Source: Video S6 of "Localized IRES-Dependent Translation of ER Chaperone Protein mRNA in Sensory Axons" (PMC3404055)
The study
The authors culture dissociated dorsal root ganglion neurons from adult rats, transfect them with reporters carrying two coding sequences on one axon-targeted mRNA, and test by fluorescence recovery after photobleaching (FRAP) whether sequences placed between the two can start translation internally.

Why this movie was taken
It is the drug-treated counterpart of Video S5. The neuron carries mCherry-myr / 5'UTR of grp78/BiP / eGFP-myr with the calreticulin 3'UTR for axonal targeting. The culture was pretreated with 150 µM anisomycin, a protein synthesis inhibitor, for 30 min before bleaching. The signal is the membrane-anchored, diffusion-limited eGFP, the second coding sequence, shown as an intensity spectrum with white brightest. Single panel: the white box is the region bleached, the arrow marks the terminal axon region measured. About 2 min before bleaching and 28 min after, 1 frame/min according to the caption; the printed clock runs from 0 to 32 min. Scale bar 50 µm.

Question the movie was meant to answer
With anisomycin present, how does the eGFP signal in the distal axon behave over time before and after the bleach?

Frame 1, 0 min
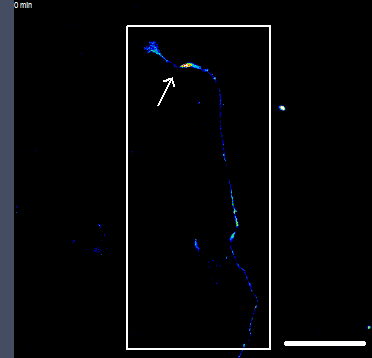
The distal axon of a cultured sensory neuron still carries eGFP, almost certainly made before the drug arrived, since anisomycin has been on for at least 30 min and eGFP is long-lived. The axon enters from a cell body out of view and ends in a splayed growth cone. eGFP lines the thin shaft unevenly and is richest in a swelling just behind the growth cone, where membrane, and perhaps locally made reporter, has probably accumulated. A brighter swelling need not mean more synthesis, because thicker axon also holds more membrane.

The calreticulin 3'UTR carries the reporter mRNA into the axon. Ribosomes would reach mCherry by ordinary cap-dependent scanning, whereas eGFP should be made only if the BiP 5'UTR recruits ribosomes internally. The myristoyl anchor keeps new eGFP near where it is made.

Bleaching will erase eGFP along roughly 200 µm of axon, including the growth cone, so slow spread from the unbleached shaft should contribute little at the terminal. Anisomycin blocks peptide-bond formation on the ribosome, however initiation occurred. Any recovery that depends on local translation should therefore fail, while recovery by transport or diffusion should largely persist. This frame is the pre-bleach baseline.

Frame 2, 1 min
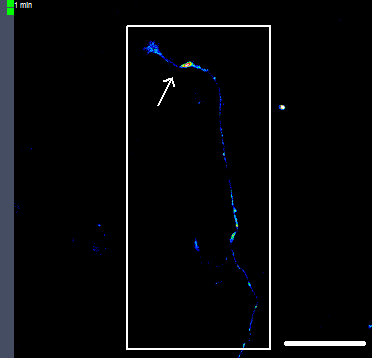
The axon holds its existing eGFP pool essentially steady, and the bleach has not yet happened. The growth cone keeps its splayed form and place, the shaft keeps its patchy signal, and the swelling behind the growth cone is still the richest site. Its outline looks slightly more compact, perhaps because membrane or organelles are shifting inside a living axon, but with only two frames this could equally be a small change in focus.

With translation blocked, a steady signal is what a long-lived, membrane-anchored protein should give: eGFP turns over far too slowly for lost synthesis to show within a minute. The steadiness therefore says nothing yet about whether anisomycin has worked. It does suggest that one exposure causes little bleaching and that the axon is not retracting or beading from acute drug toxicity, so the baseline is usable.

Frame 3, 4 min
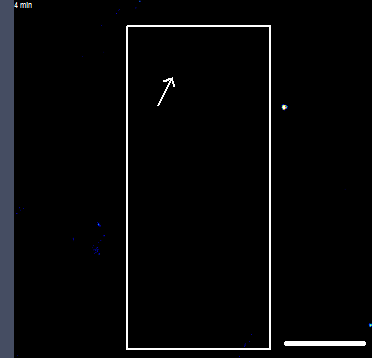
The distal axon has lost its visible eGFP because the laser destroyed the fluorophores, not because the neuron degraded the protein or withdrew. Growth cone, swelling and shaft all go dark within the bleached region between these frames, while bright spots outside it persist, so detection has not failed. The axon itself is now invisible, and its health must be inferred until signal returns.

Bleaching should leave reporter mRNA and ribosomes largely intact, so any new fluorescence at the terminal must come from newly made eGFP, from older eGFP arriving, or from molecules already made but still maturing their chromophore.

Only faint specks remain along the axon's path at the proximal edge of the region. They could be incompletely bleached eGFP or the first molecules entering from the shaft; one frame cannot separate these. The terminal shows no recovery yet, but it is too early to credit anisomycin, since synthesis and maturation take minutes even without drug.

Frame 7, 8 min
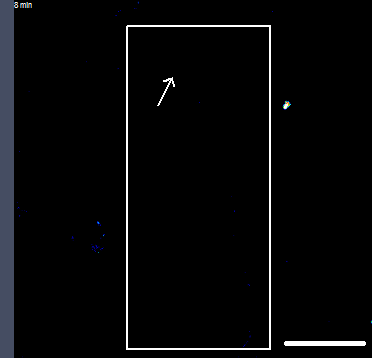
The terminal axon has not rebuilt a detectable eGFP pool about six minutes after the bleach: the growth cone stays dark, and the swelling behind it shows no more than a lone threshold-level speck at 5 and 6 min, gone at 7 and 8 min. That is what blocked peptide elongation would produce, and it argues against a large store of immature eGFP or rapid delivery of older protein to the tip. It is still early, because eGFP synthesis and folding plus chromophore maturation take minutes or longer without drug.

Along the proximal bleached shaft, faint specks persist near the edge, and one roughly 40 µm inside it recurs from 5 min onward without advancing. That site was dark at 4 min, so its signal has come back rather than simply survived, yet a stationary speck gives no sign of vesicle transport, and the edge itself is not filling steadily. By 8 min a few fainter points lie farther along the axon's former path. They are probably axonal, because the empty ground inside the bleached region shows nothing comparable, but their source is unclear.

A bright body outside the bleached region enlarges, but it is not visibly joined to this axon and is probably debris, so its change says nothing about translation.

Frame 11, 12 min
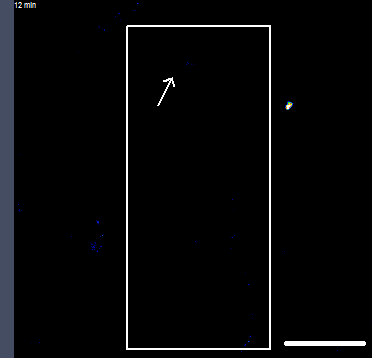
The terminal axon still has not rebuilt its eGFP pool about ten minutes after the bleach. At most, barely detectable specks recur from 9 min at the former swelling behind the growth cone, with a small cluster there at 12 min, around a hundredth of the baseline on the display's scale; the growth cone itself stays dark. They could be molecules finishing chromophore maturation, a trace of synthesis escaping the drug, or residual eGFP rising just into detection. A fixed remnant alone fits less well, because the swelling was dark at 4 min.

Along the shaft, several points recur at nearly the same places on the axon's former path, most clearly in the mid-shaft, where eGFP had been rich before the bleach. They probably mark membrane of the unseen axon. None advances steadily toward the tip, and the specks at the proximal edge only flicker, so neither transport nor diffusion visibly refills the axon. This fits blocked elongation, though slow maturation still limits what could have appeared by now.

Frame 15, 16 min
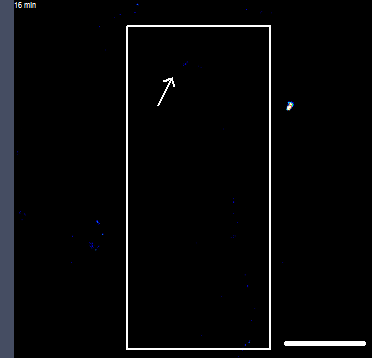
The terminal axon still does not rebuild its eGFP pool about 14 minutes after the bleach, but its dark state is no longer complete. The weak cluster at the former swelling is now present in every frame at nearly the same place, so it is probably real membrane-bound eGFP rather than noise, and it roughly doubles between 12 and 16 min while remaining only one or two hundredths of the baseline. A signal that was absent at 4 min and is creeping up is not a static remnant of incompletely bleached molecules. Slight accumulation is possible, whether from translation escaping the drug or from older protein, but so is a small change in focus at the edge of detection. The growth cone is still dark.

A few more points mark the proximal shaft at 16 min, but they were fewer at 14 and 15 min and none moves toward the tip, so they are not an advancing front of older eGFP. Their nearly fixed positions also hint that the unseen axon has not retracted far.

Slow chromophore maturation is becoming a weaker explanation for the missing recovery, since eGFP made soon after the bleach should begin to fluoresce on this timescale. Blocked elongation fits, but attributing the failure to anisomycin requires the untreated axon for comparison.

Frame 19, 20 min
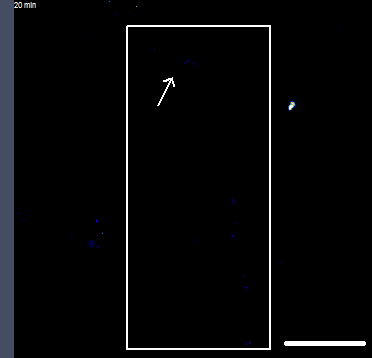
The terminal axon still fails to rebuild its eGFP pool about 18 minutes after the bleach, so reporter synthesis there is either stopped or very slow. The weak cluster at the former swelling persists, is more spread out at 20 min and continues its slow upward creep, but it has reached only about 2% of the baseline on the display's scale. From 18 to 20 min a few threshold-level points also appear at the growth cone's former site, the first signal there since the bleach; the place fits, but they come and go. Ongoing translation at a normal pace should have added much more to a membrane-anchored pool that is lost only slowly.

Along the middle and proximal shaft, points keep reappearing at nearly the same sites without advancing toward the tip, so no refilling front is visible. A small inflow of older eGFP remains possible near the proximal edge, but diffusion of a myristoylated protein would probably cover only tens of micrometres in this time.

A speck well to the side of the axon's path also recurs. It lies where an eGFP-bearing object stood before the bleach, with a trail of faint points running from it toward the shaft, so it may belong to a thin side branch. Its return shows that the weak signal is not confined to the main shaft or its terminal.

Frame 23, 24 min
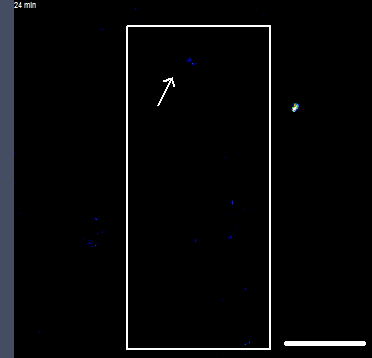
The terminal axon still has not rebuilt its eGFP pool about 22 minutes after the bleach, so any local synthesis of the reporter remains slight. The weak cluster at the former swelling stays faint from 20 to 23 min, then roughly doubles and becomes more compact at 24 min, to about 5% of the baseline on the display's scale. It extends the slow rise seen there since 12 min, though one frame cannot show whether this larger step will hold. A small focus shift or a change in membrane shape could lift residual eGFP over the detection threshold without adding any; a little translation escaping the drug, or a trickle of older protein, is also plausible. The growth cone shows only a few passing points at 21 to 23 min and none at 24 min.

The mid-shaft brightens too: its two recurring spots, about 20 µm apart, roughly double between 20 and 23 min without moving toward the tip; at 24 min the more proximal one dims and the other holds. The speck beside the axon's path peaks at 23 min as well. These sites gain in place, in parallel with the terminal, which does not look like protein travelling along the axon. By now eGFP made early after the bleach should be largely fluorescent, so slow maturation alone is a poor explanation for the missing recovery.

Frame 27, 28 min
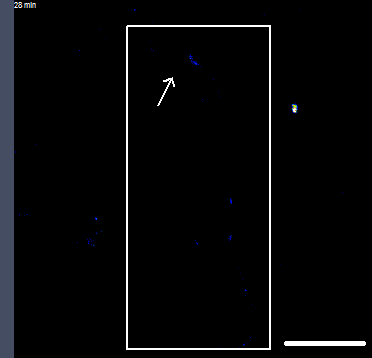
The terminal axon still lacks most of its eGFP about 26 minutes after the bleach, but the weak signal at the former swelling has held and grown, reaching roughly 8% of the baseline on the display's scale. From 25 to 28 min it draws out into a thin oblique streak pointing back toward the shaft. The step at 24 min was therefore not a one-frame flicker, and slight translation escaping anisomycin could be adding a few molecules. The growth cone, although eGFP-rich before the bleach, shows only occasional threshold-level points.

Residual eGFP spreading within the membrane, or a local focus change, could give the same shape without new protein. A focus change brightening the whole field is unlikely, because the unbleached spots outside the region hold or dim over the same minutes.

Diffusion from the unbleached shaft is a poor source, because the stretch between mid-shaft and terminal stays almost dark apart from a few threshold-level points and the proximal edge does not fill. The mid-shaft points stay in place and keep the level they reached by 23 min. Fast vesicles could cross between one-minute frames, but they have delivered no substantial pool.

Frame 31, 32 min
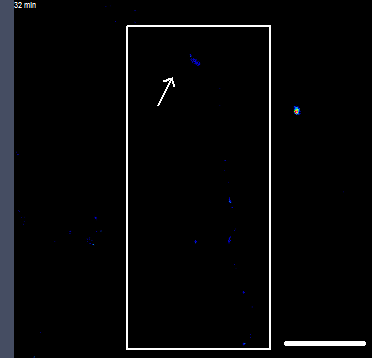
The terminal axon ends the recording, about 30 minutes after the bleach, without rebuilding its eGFP pool. The weak streak at the former swelling persists from 29 to 32 min at roughly a tenth of its baseline on the display's scale, with a brief dip at 31 min. At 32 min it broadens while its total is as high as at any time since the bleach, so the signal has levelled off or is still gaining slowly, not just thinning out. A trace of synthesis escaping anisomycin remains possible, but nothing approaches the baseline, and the growth cone is dark in the last frames.

The two mid-shaft spots also end at their highest levels, still a small fraction of what the bleach removed, and a few threshold-level points recur just beyond them along the axon's former path. They could be slight refilling with older eGFP or dim local gain, yet most of the stretch to the terminal stays dark and no front crosses it.

Overall, eGFP was steady before the bleach, then lost, with only a small, slow return. That fits recovery depending on new peptide elongation, and argues against substantial delivery of older protein. Anisomycin blocks elongation however ribosomes initiate, so this movie cannot itself show internal initiation; attributing the failure to the drug requires the untreated axon.

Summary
A sensory axon can maintain distal proteins by translating localized mRNA or by importing protein from the cell body. Here the calreticulin 3'UTR carries the reporter mRNA into the axon, the BiP 5'UTR is the candidate internal ribosome entry site for eGFP, and the myristoyl anchor slows eGFP's spread. Anisomycin blocks peptide elongation whichever way ribosomes start.

At 0–1 min the axon holds a steady pool of older eGFP, richest in a swelling behind the growth cone. The bleach, at about 2 min, destroys that fluorescence, and the bleached axon is almost entirely dark at 4 min. Faint points return along the former shaft by 8 min and as a cluster at the swelling by 12 min. The swelling then climbs slowly, with a clear step at 24 min, to roughly a tenth of its baseline on the display's scale at 32 min. The growth cone shows only passing threshold-level points from 18 min.

No front of eGFP advances from the unbleached shaft. The axon therefore neither imports nor synthesizes enough reporter in 30 min to rebuild its terminal pool.

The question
With anisomycin present, distal eGFP is steady before the bleach, disappears with it, and recovers only slightly over about 30 min. The movie answers this clearly at a qualitative level: compare 0 min with 4, 16, 24 and 32 min. Recovery is not zero, and the display threshold hides dim signal, so the fractions given are approximate.

The untreated companion (Video S5) makes the drug a likely cause. There the whole bleached shaft becomes traceable again within minutes, and the terminal regains roughly 30% of its displayed signal, about half at the very tip. These are two different axons, however, so one pair cannot exclude a poorly responsive neuron. In hippocampal growth cones, anisomycin likewise suppressed recovery of a myristoylated reporter (PMC13440112). Nor can this movie show internal initiation, since anisomycin would also stop cap-dependent translation.

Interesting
1. The weak return occurs in place and in parallel at the swelling, at two mid-shaft spots and at an object beside the axon, each reaching about 7–15% of baseline. A dotted trail before the bleach suggests that the object may be part of a thin side branch. These sites were dark at 4 min, so this is not a static remnant. Reversible switching of GFP, which acts over seconds in living cells (PMC4169462), is too fast for a rise still under way after 20 min, and a field-wide focus gain is unlikely because unbleached spots dim late. Residual synthesis, local focus change or slow delivery could explain it (fairly sure of the pattern, low confidence in the cause). In Video S5 small off-axon bodies also return in part, so not all returning signal need be axonal synthesis. Bleaching fixed neurons and a second inhibitor would separate these.

2. The terminal return lies at the former swelling, while the growth cone hardly returns, although before the bleach its membrane was about as bright as the side object that does. In Video S5 the tip regains the most. Perhaps the growth cone normally depends on local synthesis that the drug removes, or here it left focus or withdrew (location fairly sure, meaning uncertain). A membrane dye, with labelled ribosomes and reporter mRNA, would separate these.

3. The terminal patch shifts roughly 5 µm toward the shaft between 16 and 32 min, while shaft points shift a few micrometres in another direction. The swelling may be moving, or the terminal retracting slightly (low confidence; nearby debris also drifts). Phase-contrast or mCherry imaging, with and without anisomycin, would test this.

